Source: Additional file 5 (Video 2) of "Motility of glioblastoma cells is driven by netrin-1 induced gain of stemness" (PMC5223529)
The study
The authors ask how netrin-1, a secreted extracellular guidance molecule, affects human glioblastoma cells, including stem-like ones. They use patient tumour tissue, mouse xenografts and 3D cultures.

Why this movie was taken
It is the treated half of a pair; Additional file 4 shows a neurosphere without added netrin-1. U251MG human glioblastoma cells were grown as neurospheres (floating spheroids formed in serum-free medium with growth factors that favours neural stem cell proliferation). These were embedded in Matrigel, a 3D matrix gel, and given medium with recombinant netrin-1 (50 ng/ml in the methods). The movie is a single greyscale transmitted-light view with no fluorescent marker, taken on a Cell-IQ system with a 10x objective. Frames are about 30 min apart for about 24 h; elapsed time is printed at top right. Scale bar 200 µm.

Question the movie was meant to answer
How do the area and outline of a neurosphere in Matrigel behave over a day in the presence of recombinant netrin-1, and what do cells at its edge do?

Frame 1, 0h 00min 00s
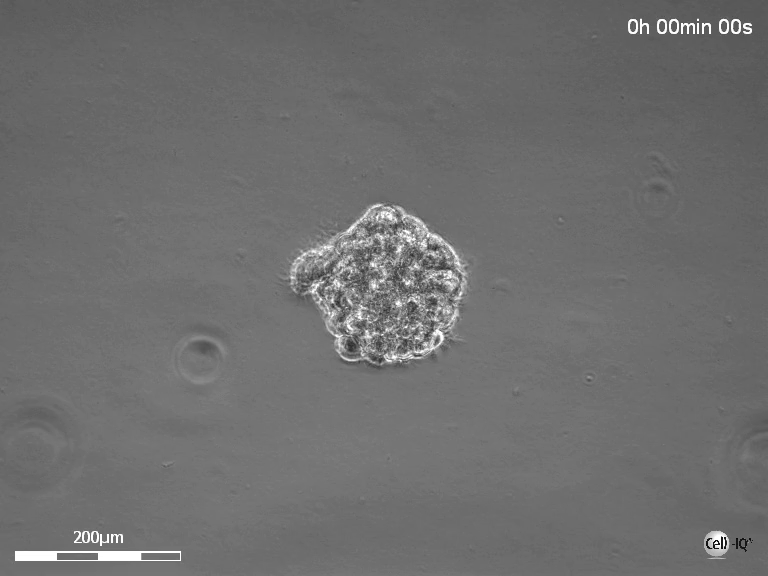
The system is a small avascular tumour mass, a neurosphere of U251MG glioblastoma cells held together by cell-cell adhesion and embedded in Matrigel, a gel rich in laminin and collagen IV. Its outline reflects a balance: cohesion and actomyosin tension round the sphere up, while division, integrin-based traction and matrix remodelling let cells push or crawl outward. In other systems, netrin-1 acts through receptors such as DCC, neogenin and UNC5 to redirect the cytoskeleton, alter adhesion and support survival. The experiment asks whether added netrin-1 shifts this balance toward spreading and invasion, though only comparison with the untreated sphere can assign an effect to it.

At the start of recording the cells are still a cohesive aggregate, about 200 µm across, with no cells clearly detached into the surrounding gel. Rounded surface cells give the mass a scalloped edge, and a multicellular lobe bulges from one flank, perhaps left from uneven aggregation or the beginning of outgrowth. The surface is already engaging the gel: fine, hair-like projections a few micrometres to about 20 µm long fringe the lobe and the opposite flank. They are probably filopodia or thin actin-rich protrusions, although matrix strands under tension could look similar. Proliferation and receptor signalling cannot be read here.

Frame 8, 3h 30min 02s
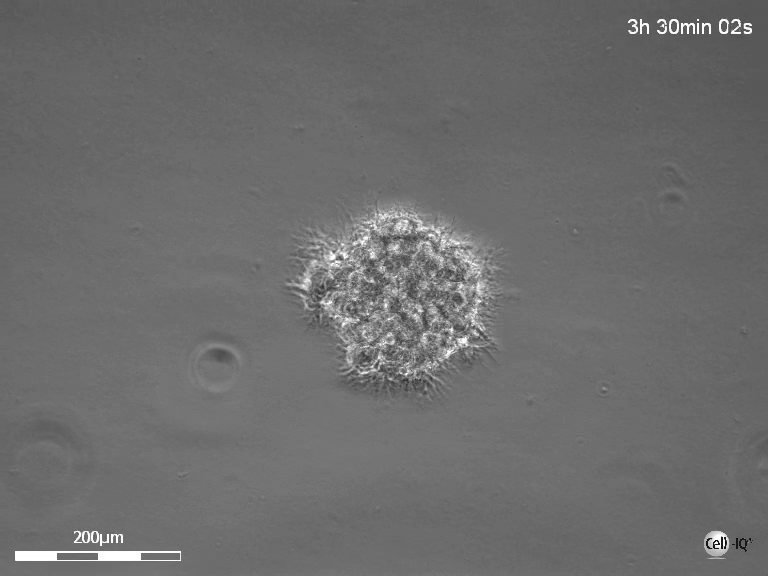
The sphere's surface cells are switching from rounded packing to active engagement with the gel, while the aggregate itself stays cohesive. Protrusions lengthen first on the lobe and the opposite flank, spread along the lower margin by about 2 h, and now fringe most of the perimeter. Many reach roughly 20–40 µm, and the concave flank below the lobe is sparser. Their progressive lengthening and thicker bases favour cell protrusions over passive matrix strands, though pulled matrix may contribute.

Actin polymerisation is probably driving extension, with integrin contacts anchoring the tips. The smooth, bright rims of the surface cells break up as the fringe grows, consistent with these cells losing their rounded shape. The compact body barely enlarges once whole-field drift is discounted, so the added area is mostly protrusions, too fast for division to explain. The lobe has not advanced, which weakens the idea that it was early outgrowth. No cell has clearly detached, and netrin-1's contribution remains unresolved without the untreated sphere.

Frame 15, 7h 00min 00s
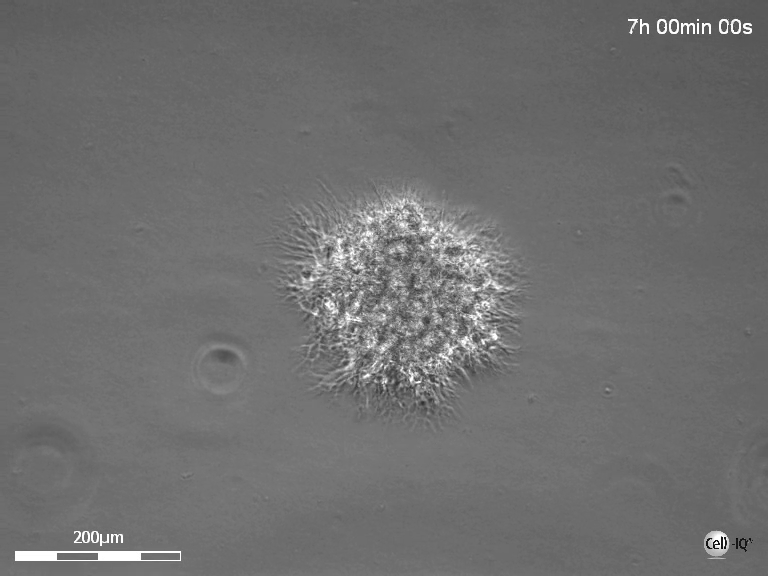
The outer cells are moving from probing the gel to spreading into it as a connected collective. The fringe lengthens fairly steadily and becomes nearly continuous, with the longest processes, roughly 50–60 µm, above the original lobe. Some processes on the lower flanks now look branched. The formerly sparse, concave flank below the lobe fills in from about 5 h, so the lobe disappears into a rounder outline because its neighbours advance while its tip barely moves.

Unlike earlier, the dense margin now also shifts outward, most clearly opposite the lobe and along the lower edge. Rounded surface-cell outlines give way to irregular, radially drawn-out texture, so cell bodies are probably elongating behind anchored protrusions, pulled by actomyosin traction. Local matrix proteolysis could help but cannot be seen. Division may contribute, but it would not by itself produce radial processes. No cell has clearly detached, so cell-cell adhesion still appears to hold the advancing edge to the mass.

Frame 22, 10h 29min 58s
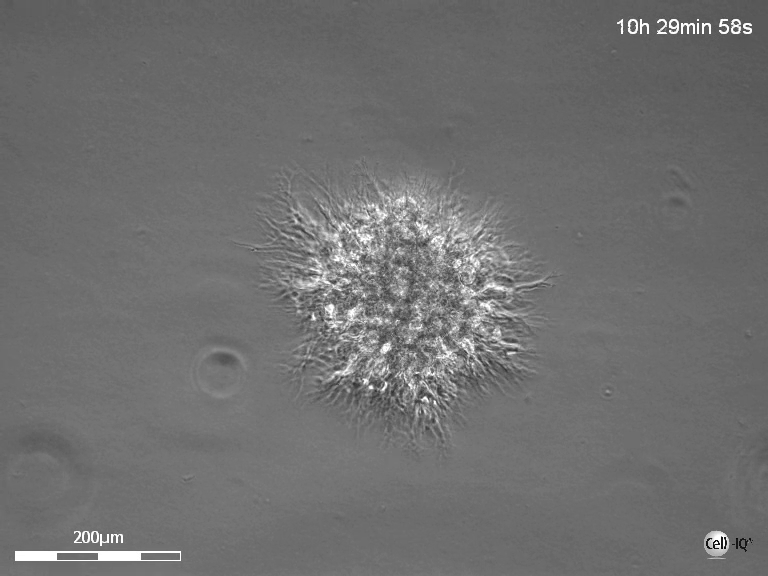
The outer cells are progressing from a fringe of fine protrusions to radial, invasive-looking strands that stay rooted in the sphere. The longest span across process tips grows from about 345 to 405 µm, fairly steadily, while the dense centre enlarges much less, so cells are mainly redistributing outward rather than the whole mass swelling.

Outgrowth is becoming uneven. On the flank opposite the lower-left concavity, one process is distinct by about 8 h, persists, and thickens at its base as its tip moves ahead of its neighbours. It may belong to a leader-like cell. Upper-left processes also acquire thicker, spindle-like segments, probably cell bodies or cytoplasm entering paths opened by the tips. Their persistence suggests stable adhesion and continued traction, with gel displacement or proteolysis possibly making room.

Compact bright bodies become prominent along the lower margin from about 9 h. They could be rounded mitotic, dying or simply out-of-plane cells, and no division is resolved. No cell has clearly detached.

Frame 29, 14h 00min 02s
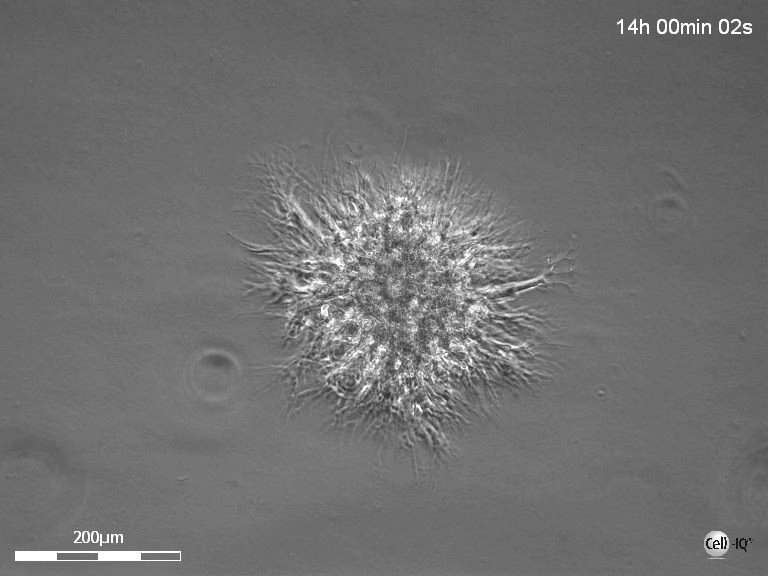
The outer cells are now moving their bodies into the gel behind their probing processes, so protrusion is turning into strand-like invasion. The leader-like process noted earlier gives the clearest case. Its shaft thickens into a long spindle, its tip begins to fork by about 12 h, and by 14 h it ends in a spray of fine branches roughly 30 µm farther out. This supports an individual cell leading there: branches probably sample and grip the matrix while contractility draws cytoplasm, perhaps the nucleus, forward. A similar thick spindle forms on the upper-left flank from about 12 h.

The longest span across tips reaches about 460 µm, with little enlargement of the dark, dense core, so outward redistribution still dominates. Outgrowth remains radial, as expected without one directional cue, although local leaders differ.

Several compact bright bodies along the lower margin fade without resolved daughter pairs or fragments, leaving their identity open. Both spindles remain rooted in the sphere, and no cell has clearly detached.

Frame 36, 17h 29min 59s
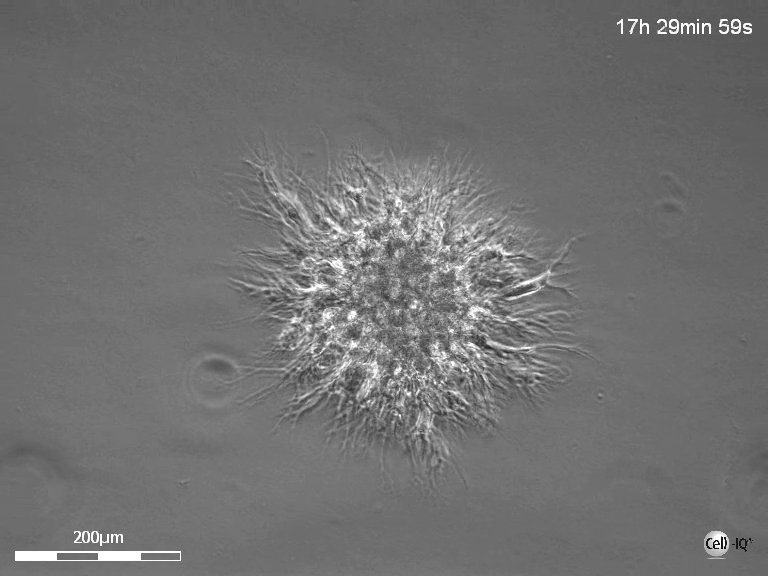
The outer cells are consolidating exploratory branches into fewer, sturdier invasion routes while new leaders emerge. The first leader replaces its fine terminal spray with two main branches in a Y. Its tips gain only about 20 µm, but its bright spindle body shifts slightly outward and its rear narrows. Probably some branches retract while the better-anchored ones are reinforced by adhesion and microtubules, letting contractility bring the body forward.

Farther along the same flank, toward the lower edge, a second long process is already traceable as a fine line by about 15 h and thickens from its base after 16 h, its tip now rivalling the first. The upper-left spindle thickens almost to its tip, so cytoplasm or cell bodies are probably following that path. The old concave flank sends out much longer processes. Below the second process, a small cluster of ring-like bodies appears among the protrusions at about 16 h and persists; these may be vacuoles or rounded fragments.

The longest tip-to-tip span reaches only about 500 µm, so outward gain is slower than earlier, while the dense core changes little. The first leader's tapered rear still meets the margin; no detachment is resolved.

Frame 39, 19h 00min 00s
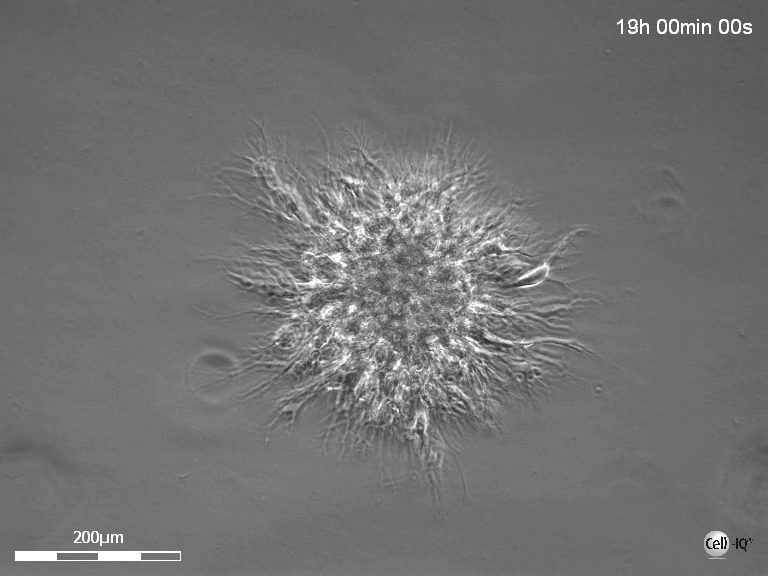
The invading cells are now renewing protrusion around most of the rim, while the first leader draws its rear toward its anchored front. That cell's spindle becomes shorter and broader: the rear of its thick body moves roughly 20 µm outward, progressively over the 1.5 h, while the front of the body barely advances and the upper arm of its Y lengthens by about 15 µm. This fits the contractile step of mesenchymal-type migration, probably actomyosin tension combined with rear adhesion release. A thin tail still runs from the body back toward the sphere, so the cell is drawing its bulk forward without yet separating.

Fine processes lengthen beyond the upper-left strand and along the lower pole, by about 20–40 µm, and others extend between the two leaders. The longest tip-to-tip span reaches about 525 µm, so the earlier slowing was not a plateau, although a small focus change could make faint tips easier to see. The second leader's main tip holds its position, and the dense core changes little.

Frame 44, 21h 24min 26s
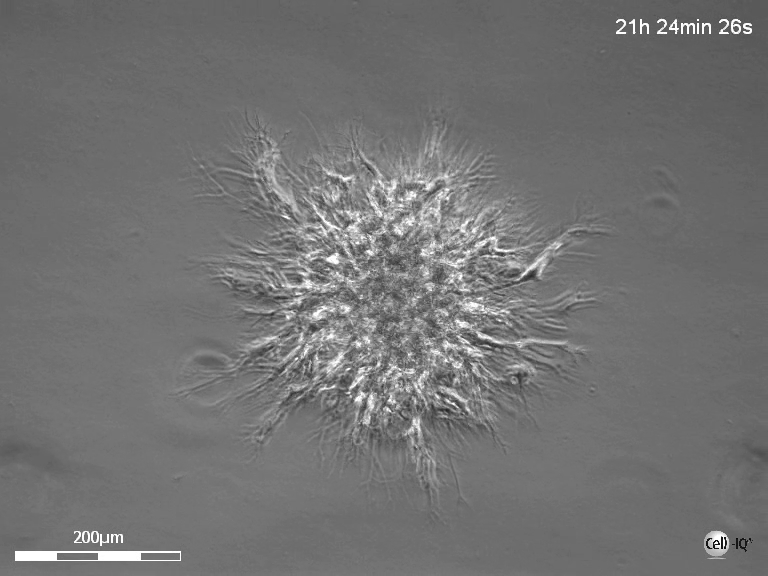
The first leader is starting another elongation cycle, moving from contraction back to protrusion along one chosen arm. Its body stays compact until about 20 h, then loses its bright rounded rim and becomes a darker wedge feeding a thickening front shaft. The upper arm's tips advance roughly 25–30 µm while the rear barely moves, and the lower arm of the Y thins and disappears, so the cell is committing to a single direction. Probably actin-driven extension and new adhesions support the winning arm while the other loses anchorage, although a small focus shift could alter brightness. A thin tail still appears to run back to the sphere, which argues against detachment.

Elsewhere, the upper-left strand thickens into a sturdy stalk ending in a fan of fine processes, probably with cell bodies following established paths. Long processes push outward at the lower-left flank, and a new bundle stands out at the top. The second leader and the lower-pole tips largely hold position. The longest tip-to-tip span reaches about 545 µm, while the dense core changes little, so invasion continues unevenly through alternating local advances.

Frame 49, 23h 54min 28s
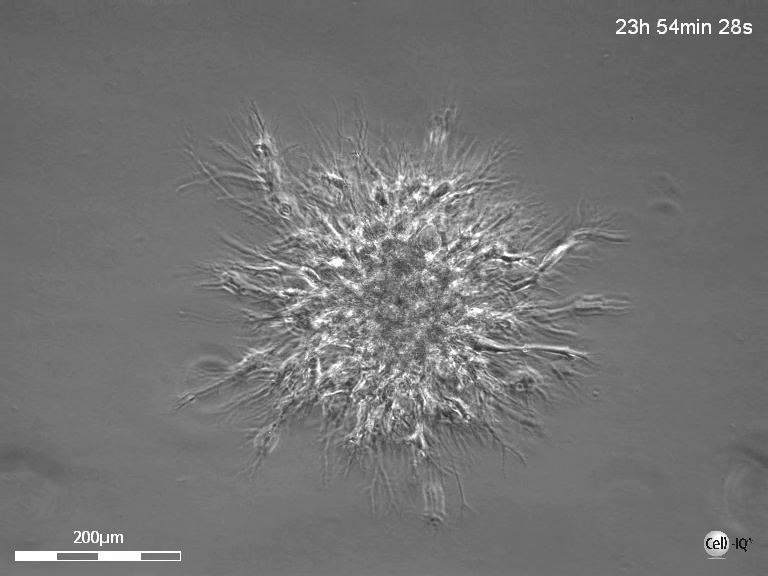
The invading cells are moving more of their bodies into established paths while the front still gains ground unevenly, from about 15 µm at the first leader's tips to 30–40 µm elsewhere. The first leader's dark wedge gives way to a long, bright spindle farther out, completing the elongation that followed its contraction. Between the two leaders, another strand advances about 30–40 µm, mostly by 23 h, then thickens near its tip, so protrusion again precedes body entry.

At the top, the lower pole and the lower-left flank, compact bodies now lie beyond the dense margin with only thin or faint material behind them. Rear contraction is probably narrowing their links to the sphere; these are the strongest candidates for detachment so far, but thin or out-of-focus tails prevent a firm call.

A smooth oval profile about 30 µm long emerges near the core after about 22.5 h, perhaps a swelling cell or large vacuole. Over the day the mass has become a radially invasive aggregate about 580 µm across its longest tips, with a persistent compact core. Redistribution explains this better than growth alone, but netrin-1's contribution still requires the untreated comparison.

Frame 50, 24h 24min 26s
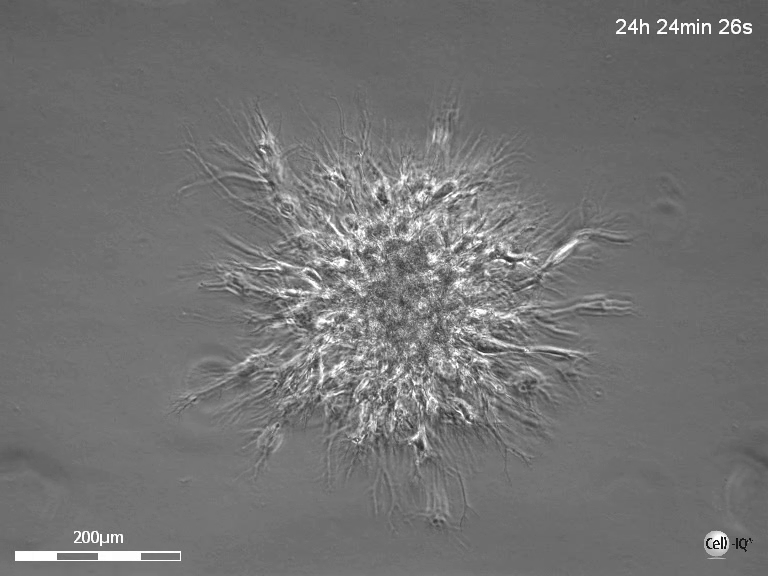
The invading cells mostly hold their positions over this half hour, so the established strands persist without a new bout of advance. Once a slight whole-sphere drift is discounted, both leaders and the strand between them gain little ground. The first leader keeps its long, bright spindle and forked front, suggesting that its adhesions still balance contractile tension rather than letting its front recoil. Given the earlier alternation of protrusion and contraction, this is too short to call a plateau.

The top, lower-pole and lower-left bodies remain beyond the dense margin, but faint trailing material still prevents a firm call on detachment. The smooth oval beside the core keeps much the same width while its outline, especially its lower edge, fades. The texture of the core sharpens at the same time, so a small change of focal plane explains this at least as well as shrinkage of a cell or vacuole, and its identity stays open. The compact core persists beneath the radial outgrowth. Whether netrin-1 shaped that outgrowth cannot be read from this sphere alone.

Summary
A glioblastoma neurosphere holds together through cell-cell adhesion, while its outer cells can grip the surrounding gel and pull themselves outward. This sphere began as a compact aggregate about 200 µm across with a few fine projections. By 3.5 h protrusions fringed most of the rim. By 7 h the dense margin was also advancing, and the original lobe was lost in a rounder outline.

From about 8 to 14 h some processes thickened into spindle-like strands, probably as cell bodies followed anchored tips. By 17.5 h a forked leader and a second long process stood out. The first leader shortened toward its front by 19 h, lost one arm of its fork by 21.4 h, and re-extended along the other until 24 h. The final mass was about 580 µm across its longest tips, with a persistent compact core.

Actin-driven protrusion, integrin adhesion and actomyosin traction probably drove this. Outward redistribution explains it better than growth alone, although division could contribute unseen.

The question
With recombinant netrin-1 present, the neurosphere's occupied area, including its processes, increases about fivefold (roughly 36,000 to 180,000 µm²), and its outline changes from scalloped and compact to radial and spiky. Edge cells first extend fine processes (3.5–7 h), then form thick, branched strands that cell bodies appear to enter (14–24 h). The 0, 7, 17.5 and 24.4 h frames show this best. Most strands stay rooted in the sphere. Bodies at the top, lower pole and lower-left flank may have separated, but this is unproven.

The untreated companion sphere (Additional file 4) also invades: it grows a fringe, branched strands and spindle-shaped leaders, but its early fringe is sparser and its area rises only about 1.3-fold by 7 h and threefold by 24 h, against about 1.9-fold and fivefold here. Spreading and leader formation therefore do not need added netrin-1, and the difference fits earlier, greater spreading with it. With one sphere per condition, and this one larger and more irregular from the start, the pair cannot prove that netrin-1 causes the difference; replicated spheres are needed. The direction cannot be assumed from other work either: blocking endogenous netrin increased migration of U87 and U373 glioma cells, and uniform netrin-1 with laminin-1 slowed U87 cells (PMC3182204).

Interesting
1. The first leader alternates elongation, rear advance and re-extension along one of two arms (17.5–24 h). This suggests mesenchymal-type, contractility-driven migration with branch selection. Confidence is moderate, from one cell and about one cycle. Membrane, nuclear and F-actin labels at 2–5 min intervals, with myosin II inhibition, would test it.

2. Leaders emerge at scattered sites although outgrowth is broadly radial, and the untreated sphere forms them too. Edge cells may differ in stem-like state, receptor level or local matrix contact. The unevenness is clear; its cause is a guess. Mosaic labelling, followed by staining leaders and followers for netrin receptors and stem markers, could separate intrinsic from matrix effects.

3. Protrusions precede thickening along the same paths, so early cells may prepare tracks for later ones through proteolysis or gel displacement. Confidence is moderate for the sequence and low for track-making, because one cell's own body could fill its process. Nuclear tracking would show whether followers enter; fluorescent matrix, degradation-sensitive substrate and protease inhibitors would separate the mechanisms.

